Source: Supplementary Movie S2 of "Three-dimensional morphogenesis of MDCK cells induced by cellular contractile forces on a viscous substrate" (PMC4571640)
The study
The authors culture MDCK (Madin-Darby canine kidney) epithelial cells on Matrigel, a gel of extracellular matrix proteins. They alter the gel with the cross-linker genipin or treat the cells with inhibitors of myosin II, Rho-kinase or MLCK, and examine cell morphology and the gel.

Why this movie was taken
It is the no-reagent control (no genipin, no inhibitor) for following the gel; a companion movie uses the Rho-kinase inhibitor Y-27632. Latex beads of 2 µm were embedded in the Matrigel as position markers. The grey image is phase contrast (10× objective, 37 °C) of cells and gel. Magenta spheres mark tracked beads; green lines are software-drawn bead trajectories, each covering 1.5 h of displacement. Neither colour is fluorescence from the cells. Single panel. The methods give one image every 5 min; no clock is printed and the movie's exact duration is not stated. The white scale bar is unlabelled; the related figure uses 50 µm.

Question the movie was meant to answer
Do beads embedded in the gel change position while cells are cultured on it, and if so, where and in what direction relative to the cells?

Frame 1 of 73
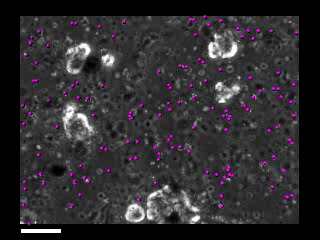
MDCK kidney epithelial cells are sitting on a soft laminin- and collagen IV-rich gel, gathered into a handful of small, separate groups, with a larger cluster at the lower edge and a few apparently single rounded cells. Their thick, phase-bright rims suggest that the cells are rounded up and piled rather than spread into a flat sheet, as is common when epithelial cells cannot get firm purchase on a compliant matrix.

In such cells, integrins link the matrix to actin, and myosin II, switched on by Rho-kinase and MLCK phosphorylation of its light chain, tensions that actin. Cadherin junctions pass the tension between neighbours. A soft gel should yield to this pull, so the 2 µm beads embedded in it act as local reporters of matrix displacement. No inhibitor or cross-linker is present here, so contractility and gel mechanics should both be intact.

The tracked beads are scattered through the gel between the clusters, and none carries a trajectory yet, so this is the reference state; any strain already built up is invisible. Beads converging on clusters would suggest that cells draw the matrix in, outward motion would suggest pushing or gel relaxation, and uniform motion across the field would point to drift.

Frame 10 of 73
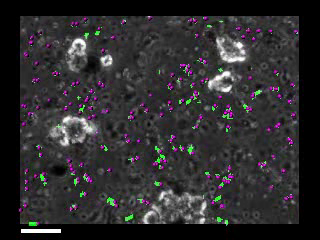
The clusters are now visibly deforming the gel, and the motion looks more like pulling than drift. Beads beneath the small right-hand cluster rise toward it while those on its flanks move inward. Beads around the large lower cluster approach it from both sides and from above, but many far from cells barely move. This pattern fits actomyosin tension passed through integrins to a compliant matrix, although myosin dependence can't be judged without the inhibitor movie.

The cells are rearranging too. The small right-hand cluster compacts and seems to turn as it nears its upper neighbour, while the left-middle cluster's protruding lobe swings round from top to side. The small rounded body beside the large cluster travels about 20 µm (if the bar is 50 µm) and comes up against it. Gel strain may be helping to draw these groups together, but active crawling could also do this. At 5 min per frame, this took about 45 min.

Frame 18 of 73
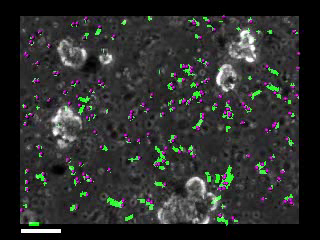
The right-hand pair and the large lower cluster keep drawing the gel inward, and the strain now reaches farther. Beads about 50 µm out from the small right-hand cluster (if the bar is 50 µm) have moved toward the right-hand pair, at roughly 5-8 µm per hour. Between that cluster and the large lower one, upper beads move up while lower beads move down, which uniform drift cannot produce. Gel beside the left clusters shows little net inward motion.

The cells meanwhile circulate within their groups. The small right-hand cluster reorients repeatedly while staying nearly in place, and its upper neighbour extends a lobe away from it. The left clusters also reshape. Around the right-hand pair, beads move inward rather than swirling, so the cells probably turn over their integrin adhesions as they rotate, while their averaged actomyosin pull stays centripetal. MDCK groups in 3D matrix are also known to rotate.

The rounded body beside the large cluster joins it: within about 15 min the dark seam between them is lost and their outlines become continuous, as growing cadherin contacts could achieve. On the cluster's other shoulder a rounded lobe rises over roughly 25 min and shifts along the upper edge. It could be a cell carried by rearrangement or one rounding for mitosis; no division is visible.

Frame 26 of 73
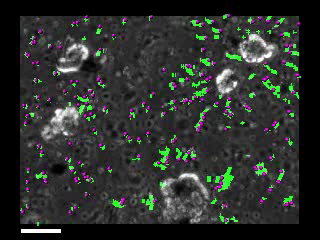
The right-hand pair is now the strongest pulling centre. Beads to its upper left move right and those on its far side move left, so displacement converges on the pair and reaches the nearby field edges. Tracks cover a fixed 1.5 h, so the added and longer ones around the upper member imply recent pulling there, not just accumulated path. The upper member meanwhile compacts from a three-lobed shape into a rounder group with one outward lobe, plausibly as junctional actomyosin tightens it. Gel tracks near the left clusters stay shorter, perhaps reflecting weaker traction or poorer anchorage.

Rearrangement continues without dispersal: the small right cluster's long axis swings from upright through horizontal and beyond within about 40 min, while it holds its place. The large cluster's rounded lobe shifts sideways, is joined by a second, and both are taken back into a smoother outline. This favours cell circulation over mitotic rounding for that lobe. The single rounded body near the upper-left cluster fades, either flattening, leaving focus or dying.

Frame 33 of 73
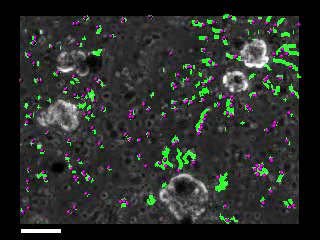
The right-hand pair is closing its gap, but its pull on the gel has become one-sided. The upper member takes in its outward lobe and rounds up over about 35 min, as beads on that same flank move toward it at roughly 8 µm per hour (if the bar is 50 µm) and their tracks lengthen. The retracting lobe probably stayed attached to matrix and hauled it in, although the matching place and time don't prove cause. On the pair's upper-left and left flanks, bead motion drops to about 2-3 µm per hour from 5-10 before, although tracks there still record the earlier pull. The small member shifts about 10 µm toward its neighbour, perhaps drawn along shared, strained gel.

The large cluster also pulls unevenly as it becomes smooth and round. Beads at its sides nearly stop and their tracks shorten, whereas beads above it keep coming down at about 9 µm per hour and their tracks lengthen. Traction has therefore probably weakened or reached mechanical balance at the sides only.

Rotation continues: the small right cluster and upper-left cluster swing counterclockwise, whereas the left-middle cluster's side lobe moves clockwise. Opposite senses argue for turning generated within each group. The upper-left cluster then separates into several rounded lobes, which need not mean division.

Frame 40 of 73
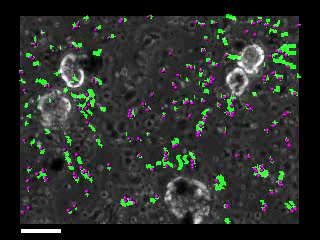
The left-hand pair has become an active pulling centre, so the weak gel motion there at frame 26 was not a fixed lack of traction or anchorage. Bead tracks lengthen between and below these two clusters, and many lower ones lead up and leftward toward the pair. The gap between the clusters shrinks from about 30 µm to a few µm in roughly 35 min (if the bar is 50 µm). Mutual hauling through shared gel would explain both, though crawling or cell rearrangement could also close the gap.

The upper-left cluster's lobes rejoin into one curved body that swings counterclockwise, its lower end moving toward its neighbour, so the earlier lobing was reversible rearrangement. The left-middle cluster absorbs its side lobe and rounds up, consistent with cortical and junctional tension.

The right-hand pair now touches, with a cleft remaining; cadherin adhesion is plausible but not shown. Tracks shorten on its upper-left flank yet stay long on the far side, suggesting that local pulling has slowed unevenly.

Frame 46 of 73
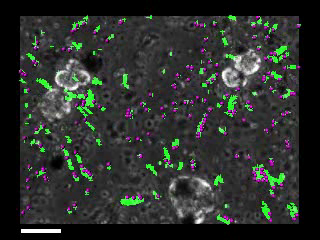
The left-hand pair has closed its remaining gap, so its outlines now meet while it keeps hauling in gel. Tracks beside and below the pair stay long, and those to its upper left point toward the meeting place, as expected if both clusters strain shared matrix. The upper cluster turns counterclockwise from upright to horizontal in about 20 min, then a third lobe emerges from its far side. Since its lobes have split and merged before, cells shifting position explains this more readily than division.

The right-hand pair remains joined at a cleft, so contact has not quickly become fusion. The small member draws in its lower tip and becomes two-lobed. Gel beneath starts rising toward the pair again, at about 6 µm per hour (if the bar is 50 µm), while far-side gel keeps moving in, so the pull has spread rather than moved.

The large cluster's smooth outline at frame 33 did not mark lasting quiet: beads to its left move in at nearly 20 µm per hour and those at its lower right begin to approach, while tracks at its upper right shorten.

Farther out, gel near the lower-right corner starts moving down toward that corner, away from every visible group. Cells outside the field may be pulling it.

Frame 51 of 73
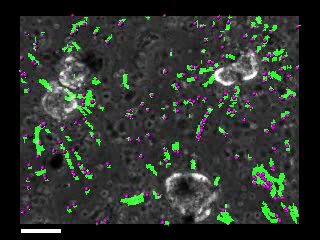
The right-hand pair is starting to behave as one group. Over about 25 min its cleft becomes shallower and its outlines join more smoothly, with a notch remaining underneath. Strengthening cadherin contacts and tension around the shared edge would explain this, but merged outlines don't prove a continuous junction. The small member meanwhile elongates leftward, its outer edge advancing roughly 10 µm (if the bar is 50 µm). Beads on that same side speed up to about 8 µm per hour toward the pair, so cells there probably grip new matrix and haul it inward as they extend.

In the left-hand pair, the upper cluster turns from horizontal to upright and takes in its side lobes, while the lower one shifts a few µm toward it. Tracks below the pair persist, and a long one appears at its lower left, again supporting shared traction.

The large cluster broadens and flattens its top, and a lobe becomes distinct at its lower right. Tracks lengthen at lower right but not at upper right, as expected if pulling sites shift with cell rearrangement.

The fastest gel motion is now near the lower-right corner, where beads move down and rightward at roughly 15 µm per hour, away from all visible groups. A strong puller beyond the field would explain this better than traction from the large cluster, toward which these beads do not move.

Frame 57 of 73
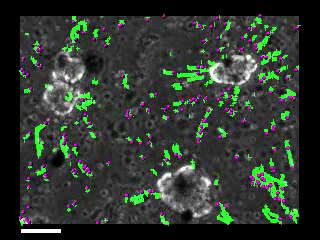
The right-hand pair now moves and pulls largely as one group. The notch underneath fills within about 20 min, leaving a smooth lower edge, while an indentation persists above. Continued tightening of cadherin contacts and the actomyosin along the shared edge would explain this, though cells flowing into the notch could too. The joined body levels out and its left end advances several µm (if the bar is 50 µm). Tracks ahead of that end lengthen markedly and lead toward it, strengthening the idea that the leading cells grip matrix and draw it back as they extend.

The large cluster's flat top breaks into lobes, with a central dome rising and the left edge moving outward by roughly 10 µm as the right edge draws in. Nearby gel tracks change little, so its cells can rearrange without a matching surge in pull.

The left pair stays touching: the lower cluster rounds up and the upper one becomes lobed again. Their pull is increasing. Beads within about 55 µm move in at roughly 10 µm per hour, about twice as fast as just before, and those below rise faster even though some tracks there fragment, probably as beads are lost to tracking.

Gel near the lower-right corner, which had been streaming out of the field, slows sharply.

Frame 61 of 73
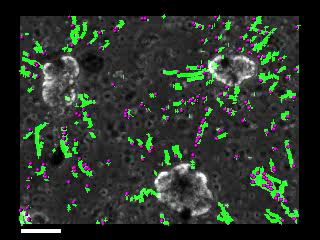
The left-hand pair is now joining into one body, as the right-hand pair did earlier. Over about 20 min the bright borders between its clusters fade and the outer edge becomes nearly continuous on the left, with an uneven seam on the right. The pair also shortens by roughly 15 µm (if the bar is 50 µm), mainly as its lower edge moves up. Growing cadherin contacts and tension along the shared edge would pull two rounded groups together like this, though cells flowing across the seam, or overlap in depth, could also blur the border.

Gel pulling strengthens all round the pair as it joins: beads come down from above, in from the upper left and up from below, at about 15 µm per hour or more near the cells.

The right-hand group rounds its ends and bulges underneath. Gel ahead of its left end has almost stopped, so the long tracks there record earlier pull. Some beads above and to its left, hauled in during the first two hours, have slid back about 4-6 µm since frame 46. This looks like partial elastic recoil of the gel, although the group's own leftward shift could contribute.

The large cluster keeps its lobes, and beads above it move down toward it. A new cell body edges in at the lower-left corner; the spheres and tracks on its bright rim probably follow the cells, not gel.

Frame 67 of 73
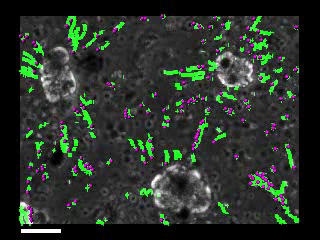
The right-hand group now rounds up as a single body. Over about 30 min its long axis shortens from roughly 57 to 46 µm (if the bar is 50 µm) while it grows taller, mostly because its left end withdraws. That end's extension was therefore temporary, not the start of sustained migration. Tension around the shared edge would favour this compact shape, but cells circulating inward could also produce it. Gel tracks ahead of the withdrawn end stay long, partly recording earlier pull in their 1.5 h window, while several far-side tracks shorten.

The left-hand group loses the uneven seam on its right margin, then pushes a rounded lobe about 10 µm upward as its lower edge rises. Tracks above and to its upper left remain long and lead toward it, while a long track below breaks up. The group is probably moving into the matrix it is hauling in.

The large cluster becomes rounder; tracks at its left and lower right shorten, while those to its upper left lengthen toward it, so its pull remains uneven.

The group at the lower-left corner pushes farther into view. Beads just above it, which had been creeping up toward the left-hand group, turn round and move about 3-6 µm down toward the newcomer. Gel therefore changes direction as a new pulling centre arrives, good evidence that local cells set its motion.

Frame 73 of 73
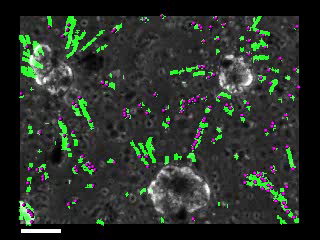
The left-hand group is travelling into the matrix it has been hauling in, supporting the suggestion at frame 67. Over about 30 min its rounded lobe swings counterclockwise by roughly 20 µm (if the bar is 50 µm), from the top to the upper left, until it overlies gel tracks there. The rear edge follows upward, and the tracks above and below still lead toward the group. Cells probably grip the strained gel ahead and release it behind, though rotation of the joined group could account for much of the swing.

The right-hand group draws in its left side and becomes more compact, while tracks on that side thin and shorten, suggesting that pull there is easing. The large cluster smooths its lobes and its left edge spreads about 6 µm outward, as tracks at its upper left lengthen toward it and those at its lower right nearly vanish. The group at the lower-left corner stays in view, and beads just above it now carry tracks leading down to it.

Overall, beads near clusters have moved mainly toward them, as local cell traction would produce. The role of myosin must be judged from the inhibitor experiments.

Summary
MDCK cells on soft Matrigel stay in compact groups and deform the gel around them. Actomyosin tension, passed to the matrix through integrins and between cells through cadherins, is the likely engine, though no molecule is seen here. Times assume 5 min per frame, or 6 h in all; tracks vanish after about 18 frames, which fits that interval and their 1.5 h window. By 45 min (frame 10), beads near the right-hand and large groups were moving toward them. By about 2 h (frame 26), displacement converged on the right-hand pair from several sides. The left-hand pair became a strong pulling centre by about 3¼ h (frame 40) and pulled hardest as it joined, at about 5 h (frame 61).

Cells circulated within groups throughout, and lobes came and went. A rounded body joined the large lower group within the first 90 min. The right-hand pair touched by about 3¼ h and moved largely as one body by 4⅔ h (frame 57); the left-hand pair touched by 3¾ h, began joining at about 5 h and then shifted toward matrix it was hauling in. Another group entered at the lower-left corner late on. No division was clearly seen.

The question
Yes, the beads move, and near cell groups they move mainly inward, typically at 3-15 µm per hour (if the bar is 50 µm). Frame 26 shows opposite motions converging on the right-hand pair, which uniform drift cannot produce. At frame 61 nearly all beads within about 55 µm of the left-hand pair were moving in. Near the lower-left corner, beads reversed direction when the new group arrived. Pull was uneven and intermittent: flanks fell quiet within half an hour, and some gel slid partly back. Many beads far from cells barely move.

Depth and force remain open. In a companion bead movie, most likely the Rho-kinase inhibitor one, groups still turn and reshape but typical beads move less than 0.5 µm in 1.5 h, against roughly 3-5 µm here. This favours Rho-kinase-driven contractility. In other cells on Matrigel, inhibiting myosin II or Rho-kinase likewise weakens contraction (PMC6834294).

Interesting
First, both neighbouring pairs approached and joined as the gel around them was pulled. Groups may attract one another through shared strain. Approach is clear, but cause is uncertain, because crawling could suffice. Cutting the gel between groups with a laser, or stiffening it with genipin, should slow approach if strain guides it.

Second, groups turned, sometimes in opposite senses, while nearby gel moved mostly inward. Turning also continues in the companion movie where gel hardly moves, so it may not need strong matrix pulling. I am moderately sure of turning, less so of its mechanism. Nuclear tracking with labelled paxillin and 3D traction mapping would test it.

Third, from about 3½ to 4½ h gel near the lower-right corner moved out of the field at up to about 15 µm per hour, away from every visible group. Unseen cells beyond the corner are the likely pullers, since such a group did appear at the lower left, but they were never seen here. A wider field would settle it.

Fourth, some beads pulled about 12-15 µm toward the right-hand pair later slid back about 4-6 µm. The gel may store part of the strain elastically and keep the rest as lasting deformation, although moving cells could have carried it. Dissolving or relaxing the cells and watching the recoil would tell.

